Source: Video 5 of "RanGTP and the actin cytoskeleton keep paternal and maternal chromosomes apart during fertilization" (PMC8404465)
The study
The authors use live imaging, immunostaining and drug or protein treatments of mouse eggs to study what controls where sperm fuse on the egg surface and where paternal chromosomes lie relative to maternal ones.

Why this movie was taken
It is part of testing whether F-actin has a role in how Juno, an egg membrane protein essential for sperm fusion, is distributed on the cell surface. Live, unfertilized mouse eggs without their zona pellucida are labelled with a fluorescent anti-Juno antibody (grey; brighter means more Juno label). Chromosomes and actin are not shown. There are two panels, each with one main egg and parts of neighbours. They are not labelled; from the caption order, left is probably DMSO (control) and right Latrunculin B (LatB, an F-actin inhibitor). The two were filmed on different microscopes, so brightness cannot be compared between panels. Confocal z-series, 3 min per frame, 0 to 204 min after adding DMSO or LatB. No scale bar.

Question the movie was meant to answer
Does the Juno pattern on the egg surface change over time after each treatment, and if so, how and where?

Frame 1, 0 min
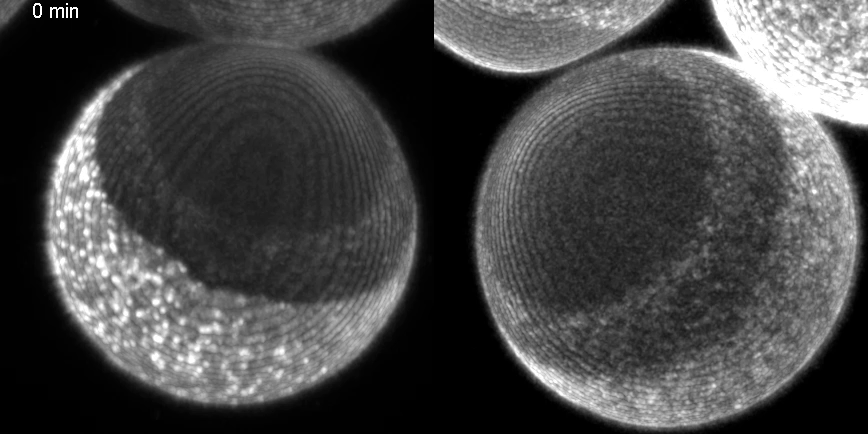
Each cell is an unfertilized mouse egg, normally arrested at metaphase II, stripped of its zona so that antibody reaches the plasma membrane. Juno is a GPI-anchored protein that sits in the outer leaflet and binds Izumo1 on sperm. From other work, Juno is enriched over the microvillus-rich cortex and sparse over the smooth cortex above the meiotic spindle [PMC10450504], where chromosomes induce an actin cap and sperm rarely fuse. Because a GPI anchor has no cytoplasmic tail, actin would have to act on Juno indirectly, perhaps through microvilli, cortical barriers or membrane flow. Inhibiting actin assembly with LatB tests whether this polarity needs continuous F-actin.

At time zero both eggs are already polarized, so this is the baseline before the drug can have done much. In the probable control, a Juno-poor domain meets Juno-rich membrane at an abrupt border, and the rich side is packed with bright puncta. These are probably Juno clusters, possibly enhanced by antibody cross-linking; they need not be single microvilli, because immunogold finds more Juno in the flat membrane between microvilli than on them [PMC10450504]. The probable LatB egg also has a broad Juno-poor domain, but its border is more gradual and a faint band of Juno crosses the domain; a weaker band lies inside the control's too. The Juno-poor domains presumably overlie the spindles, though chromosomes are not labelled. The fine concentric lines come from the z-sections, not from membrane structure.

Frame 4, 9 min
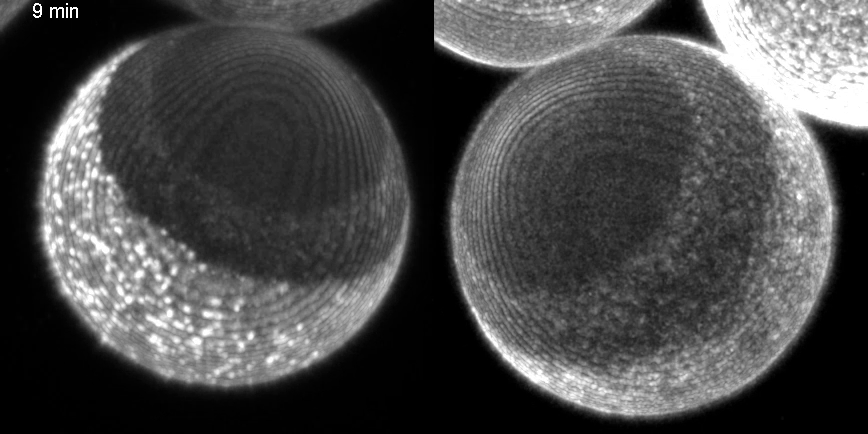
Juno polarity survives the first nine minutes in both eggs, so the large-scale pattern does not collapse as soon as the drug is added. In the probable control, the Juno-poor domain keeps its extent and abrupt border while the egg drifts slightly as a whole, and the Juno-rich side remains densely punctate.

In the probable LatB egg, the Juno-poor domain also persists, but the faint band crossing it loosens: the narrow ridge becomes a broader, mottled zone that blends into the darker membrane beside it. The outer transition to Juno-rich membrane stays in place. A bright Juno spot near that edge can be followed throughout and keeps roughly its position on the egg, which argues against large-scale membrane flow there.

LatB sequesters actin monomers, so filaments are lost as they turn over. The band may be an early site where weakening cortex or microvilli let Juno spread locally, but the change is small, and slight rotation or a focus shift could contribute.

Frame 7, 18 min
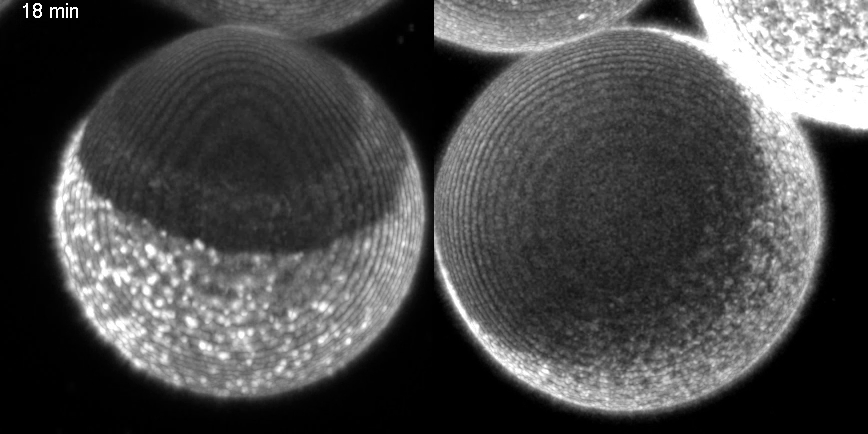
Juno polarity holds in both eggs through 18 min, but the finer structure of the Juno-poor domain now diverges. The probable control egg rolls as a whole, mostly between 15 and 18 min: its abrupt border swings round and the neighbouring puncta travel with it. This is passive rotation of a loose, zona-free egg, so the apparent change in the domain's shape is not Juno redistribution. The weak inner band also persists.

In the probable LatB egg, the Juno band disperses where it lies. It is clearly brighter than the membrane on both sides at 9 min, has sunk to faint mottling by 12 min and is gone by 15 min, leaving one broad Juno-poor domain with a graded, granular edge. The surrounding Juno-rich border keeps its place on the egg over the same minutes, and the band would have had to turn through tens of degrees to leave view, so rotation does not explain the loss. Perhaps weakening actin released a local microvillar or cortical structure that held the band, letting its Juno spread thinly. Juno from the rich side does not flood in.

The LatB egg's profile also widens by about 2 to 4% between 6 and 18 min. A softening cortex that lets the egg settle and flatten would do this, but a change in the depth sampled could too. The timing fits a drug effect, though a single egg cannot prove one.

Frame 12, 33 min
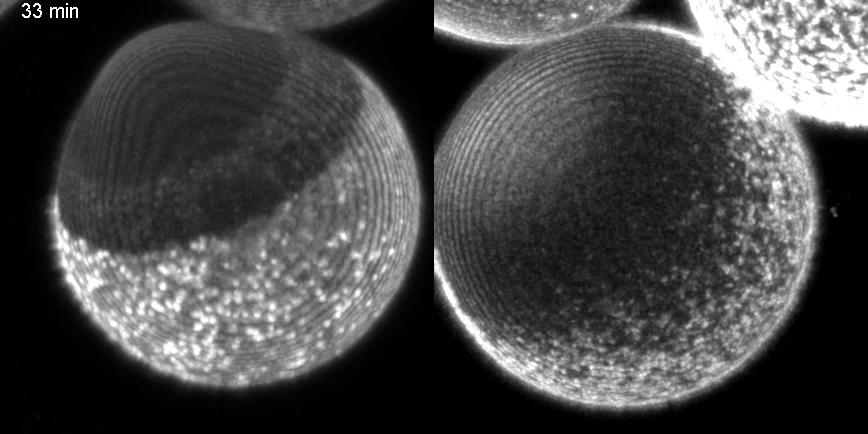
In the probable LatB egg, Juno is now reorganizing within its own domain: from about 21 min, the fine granular label progressively coarsens into brighter clumps separated by Juno-poor gaps, leaving a ragged border. An overexposed neighbour in the same panel coarsens too, into thick, worm-like patches, which makes rotation alone an unlikely explanation. As filaments are lost, microvilli probably shorten or merge and cortical barriers weaken, letting Juno coalesce; antibody cross-linking could promote this. Global polarity persists, so Juno is regrouping locally rather than flooding the poor domain.

The poor domain itself changes in place. A diffuse, weakly labelled zone strengthens on the side away from the clumps until 33 min, while the membrane between it and the clumps gets darker. The egg seems to roll by only a degree or two between frames, too little to bring a new region into view. Juno may therefore have redistributed within the domain, although deeper sampling of a widened egg could also brighten that side.

The probable control egg keeps rolling, carrying its border and puncta together. Its border stays abrupt, its weak inner band persists, and its puncta show no comparable sustained coarsening.

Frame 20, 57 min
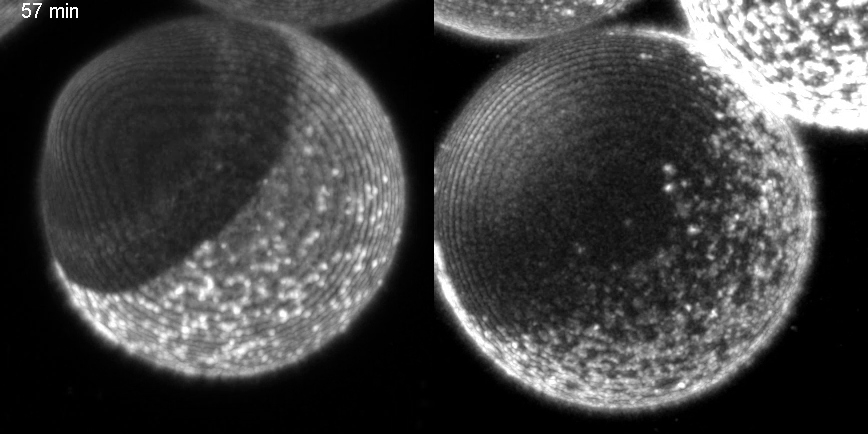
In the probable LatB egg, Juno keeps condensing locally while the global polarity holds, and the pattern it forms is starting to freeze. The fine label at the domain edge gathers into fewer, brighter clumps with wider Juno-poor gaps. Before about 45 min the fine pattern was largely replaced from one frame to the next; now most of it can be recognized 3 min later. From about 42 min a few bright clumps stand out at the inner edge, and a faint isolated one is visible inside the poor domain by about 51 to 57 min. Loss of filaments probably lets microvilli collapse or merge, drawing Juno together, and also removes the actin turnover that would keep shuffling it; large antibody-linked aggregates would diffuse slowly too. The neighbour's worm-like patches also thicken and separate. The diffuse zone opposite the clumps peaks near 42 min and then begins to fade.

The probable control egg rolls again, mostly between 36 and 42 min, then nearly settles. Its border and weak inner band turn with it, and the border stays abrupt. However, some of its round puncta now lie in short, curved chains, so modest Juno regrouping also occurs without LatB, perhaps through antibody cross-linking. LatB's probable effect is therefore stronger clumping and a ragged border, not clustering itself.

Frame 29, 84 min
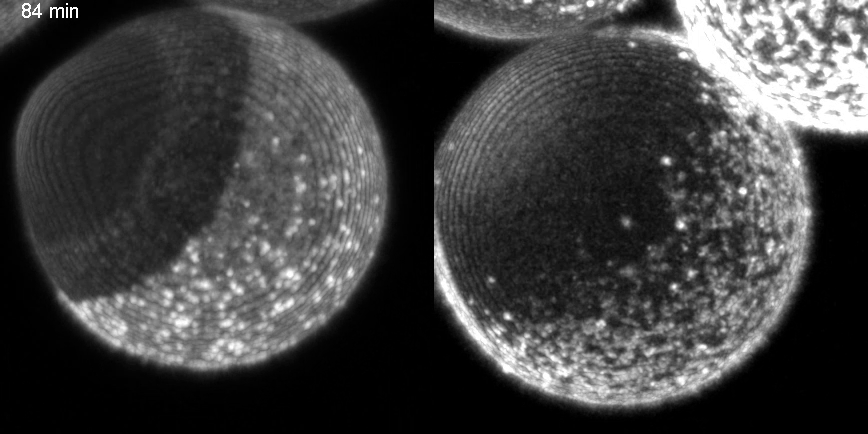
In the probable LatB egg, Juno clumps grow and break up where they lie. Of two neighbouring clumps at the inner edge, one stays put and brightens only slightly, while the other breaks into faint pieces at its own position between 66 and 72 min. They do not move together, so this is local dispersal of one clump, not fusion of the two. The faint isolated clump inside the Juno-poor domain roughly doubles in brightness without moving relative to the egg, so it probably gathers nearby Juno instead of travelling in. Most of the fine pattern now lasts from one frame to the next, as expected if filament loss has stopped the microvillar and cortical movements that shuffled it.

The outer fringe of the poor domain slowly gains label as more clumps become visible there, while the diffuse zone on the opposite side fades. The centre stays empty, so polarity persists after more than an hour of treatment even as its border loosens.

The probable control egg rolls slowly, swinging its border and inner band round together. The border stays abrupt, with only slight unevenness. Its curved chains of puncta largely break into separate round puncta by 66 min, then form some looser groups by 84 min, so the chains noted earlier were a transient arrangement, not progressive clustering.

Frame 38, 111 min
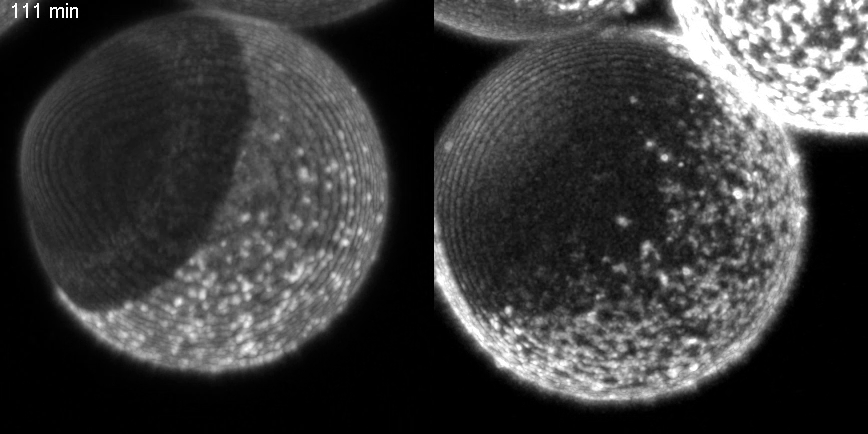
In the probable LatB egg, Juno polarity outlasts nearly two hours of treatment, but the edge of the rich domain is creeping inward. Sparse clumps in the outer fringe of the poor domain become brighter and more numerous, and faint label there gathers into a short irregular cluster, while the centre stays dark. The bright landmark clumps barely move, so the egg is not simply turning its rich side into view, and no clumps are seen streaming in. Juno more probably spreads a short way past a weakened border, too dim or fine to follow, and is then trapped in local clumps.

The clumps also keep remodelling in place. Near the edge, a small spot becomes distinct beside an existing clump by about 93 min and both persist, while another bright edge clump fades early in the interval. Juno therefore both gathers and disperses over short distances. The neighbour's patches look shorter and rounder, suggesting continued condensation there too.

The probable control egg rolls only slightly, and its border remains abrupt, even becoming smoother. Its large puncta groups give way to smaller, more evenly spaced puncta, which again argues against progressive antibody-driven clustering. The inner band dims only in step with the label over the whole egg, so it persists and the dimming is probably bleaching.

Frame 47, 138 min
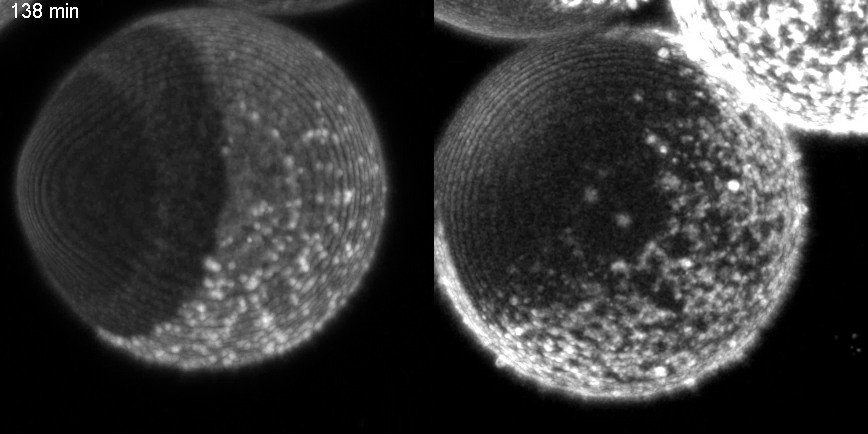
In the probable LatB egg, Juno's global polarity holds past two hours, although clumped label now occupies more of the poor domain's outer fringe. Since about 70 min the inner limit of the clumps has come inward by roughly 10 µm, if the egg is about 80 µm wide, while landmark clumps have hardly moved. The core of the domain stays nearly empty. A weakened border probably lets some Juno through and local trapping then holds it, which would explain a creeping front without streaming clumps.

A second clump emerges in the middle of the Juno-poor domain at about 126 to 129 min, beside the older one, and is clear at 138 min; the older one dims meanwhile. No clump is seen travelling in from the border, so it probably gathers from sparse local Juno, although Juno too dim to see could also have diffused in. In the rich domain, clumps join into irregular strands around wider Juno-poor gaps, and most of this pattern now keeps its form for 15 min or more. Small bumps project from the egg's outline by about 132 min, perhaps where membrane lifts off a weak cortex.

The probable control egg rolls, swinging its abrupt border round with the adjacent puncta. Near the border, puncta line up in short rows by 126 to 132 min, then partly loosen, again showing reversible regrouping. The inner band is still clear.

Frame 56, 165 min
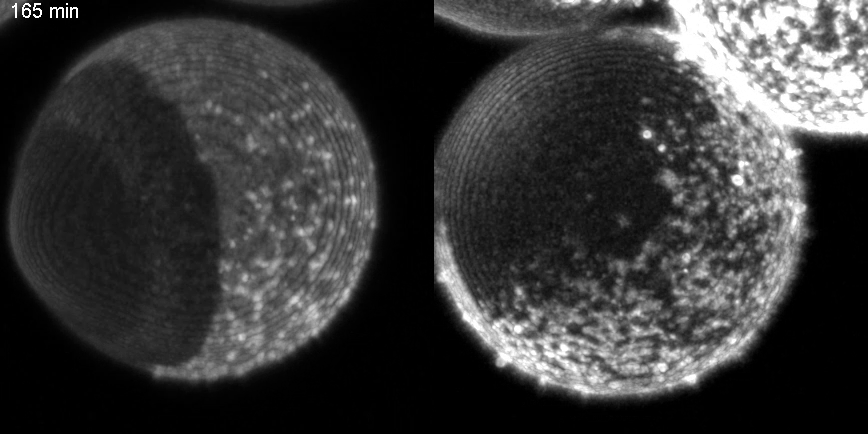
In the probable LatB egg, Juno polarity persists while some clumps change form. From about 150 to 162 min, several bright edge and rich-side spots resolve into tiny rings with darker centres, and more bumps stand out along the egg's outline. These are probably small membrane blebs or buds carrying Juno, as expected where cortical support weakens, so not all the earlier clumps need be flat Juno patches. The front of clumped label in the poor domain's fringe has stopped advancing, so the border has loosened without collapsing.

Both isolated clumps inside the Juno-poor domain hold their places but weaken, the older one continuing a slow decline. Their Juno may have dispersed or been internalized, though a focus shift could dim the egg's centre while sharpening spots nearer its edge. Either way, they did not seed a spread of Juno across the core of the poor domain.

The probable control egg keeps rolling, swinging its border and inner band round together. The border stays abrupt, and the puncta regroup loosely and look somewhat fainter, without rings or the rounded outline buds of the LatB egg.

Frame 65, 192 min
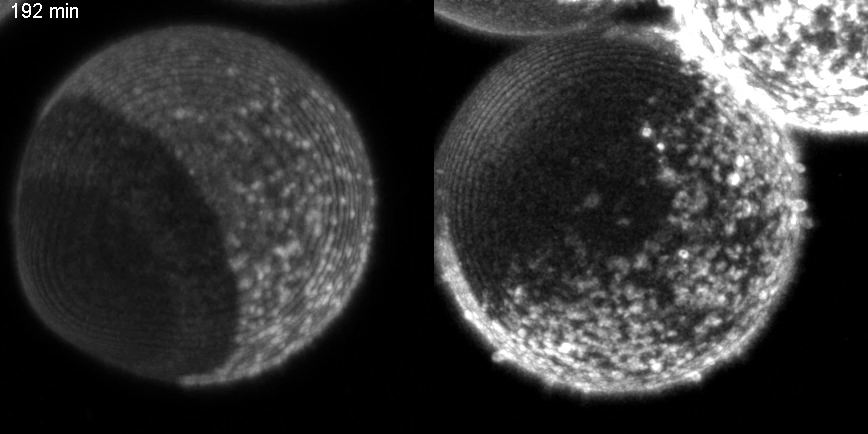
In the probable LatB egg, Juno polarity still holds past three hours, and the rich membrane has settled into a nearly static mosaic. Clumps and gaps keep much the same size, and most of the pattern can be recognized 15 min later, whereas it was remade within minutes at the start. This fits Juno trapped in aggregates or collapsed membrane once actin turnover no longer stirs the cortex. What does still change is the outline: six or so bumps now project, and several are rounded, some with dark centres from about 168 min. This strengthens the reading that the egg forms Juno-carrying blebs or buds where its cortex is weakened, though without a membrane or actin label it remains an inference. Two rings at the domain edge and one within the rich side keep nearly their places.

One isolated clump in the Juno-poor domain, faint at 165 min, is clearer again from 174 min and broader by 192 min, while its neighbour stays faint. Its earlier fading was therefore probably partly a focus effect, not lasting internalization.

The probable control egg rolls further, tilting its still-abrupt border. Some puncta line up in a short row around 183 to 186 min that has loosened by 192 min, and its outline stays smooth.

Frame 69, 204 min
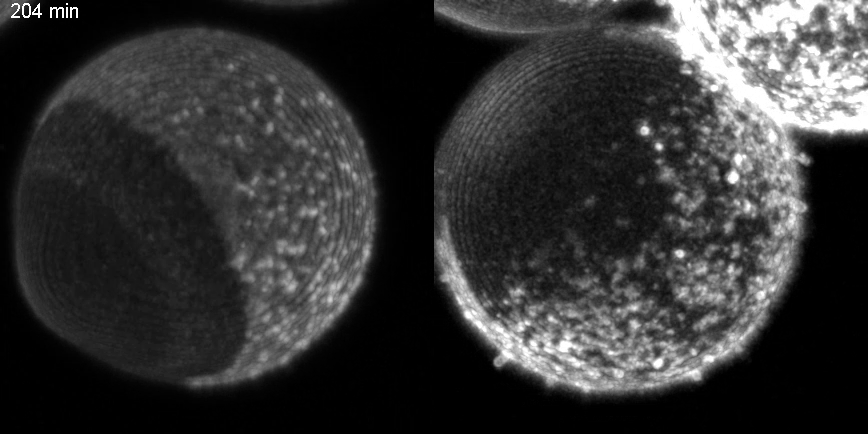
Juno polarity lasts to the end of the movie in both eggs. In the probable LatB egg, the core of the poor domain stays nearly empty after 204 min, while its fringe and the rich side remain clumped and ragged-edged. The bright edge spots keep nearly their places, and the outline becomes rougher still: a bump beside the overexposed neighbour, present for at least half an hour, projects more clearly, fitting continued blebbing of a weakened cortex. The isolated clump in the poor domain looks faintly ring-like at 198 min but not at 204 min, so it may also be a small bleb moving through focus.

The probable control egg turns slightly, carrying its inner band round. Its border stays abrupt, beside a diffuse strip with few puncta, and one short bar of puncta persists while others regroup.

LatB thus probably alters Juno's local packing, stops its local remodelling and blurs the border, while global polarity persists without normal actin turnover, perhaps through drug-resistant filaments or actin-independent membrane organization. With one main egg per condition and no actin label, this cannot show that polarity is F-actin-independent, nor how it was established.

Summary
Juno, a GPI-anchored sperm receptor, is polarized on both metaphase II eggs at 0 min: rich membrane, from other work microvillar, borders a poor domain that presumably overlies the unlabelled spindle. This polarity lasts to 204 min in both. The probable control egg rolls repeatedly and carries its abrupt border round. Its puncta regroup reversibly throughout and its label dims overall, probably by bleaching. In the probable LatB egg, a faint band crossing the poor domain disperses in place between 9 and 15 min. From about 21 min, fine Juno label coarsens into clumps separated by gaps, leaving a ragged border by 33 min. The pattern then progressively freezes: at first it is largely remade every few minutes, later most of it lasts 15 min or more. Between about 60 and 130 min clumped label creeps into the outer fringe of the poor domain, by roughly 10 µm, then stops. Isolated clumps appear farther in by about 51 to 57 min and near 126 min, but Juno never fills the core. Outline bumps from about 132 min and rings from about 150 min suggest Juno-carrying blebs. Filament loss probably lets microvilli collapse, weakens cortical barriers and stops the stirring of surface Juno, while something else, or drug-resistant actin, maintains the global pattern.

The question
The movie answers partly. After probable DMSO, Juno's domains and abrupt border persist (0, 33, 84, 165 and 204 min); changes in the domain's apparent shape mostly reflect rolling, and only the puncta regroup. After probable LatB, the Juno-poor domain also persists, but its inner band is lost (9 to 15 min), Juno becomes coarse, clumped and nearly static (compare 0 with 33 and 84 min), and clumps populate the fringe of the poor domain (compare 66 with 138 min), with ring-like spots and bumps later (165 and 204 min). Persistence of polarity is clear in these eggs. Attributing the local changes to LatB is less certain: there is one main egg per condition, microscopes differ, and actin loss was not verified. Panel identity is inferred, though a companion movie from the study labels DMSO on the left and LatB on the right.

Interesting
1. The Juno-poor domain is subdivided. A weak inner band separates two poorer zones; it persists in the control egg but disperses within minutes in the LatB egg. It might mark the edge of the actin cap or the myosin II ring that surrounds it in metaphase II eggs [PMC3179692]. I am confident the band exists, and that rotation did not hide it, but unsure of its identity. Co-imaging Juno, F-actin, myosin II and chromosomes, with drug washout, would test this.

2. The LatB egg's Juno pattern freezes after about 45 min, while the control's puncta keep rearranging. Actin turnover in microvilli may normally stir Juno across the rich domain, so that sperm meet a constantly remixed surface. I am confident of the slowing, less so of its cause, since antibody cross-linking could also immobilize clumps. Single-molecule tracking of Juno with monovalent labels, with and without LatB, would test this.

3. Juno-bearing rings and outline bumps arise late in the LatB egg. They could be blebs that later shed Juno, lowering sperm binding. I am moderately confident. A membrane dye, electron microscopy and assays for Juno on released vesicles would test this.

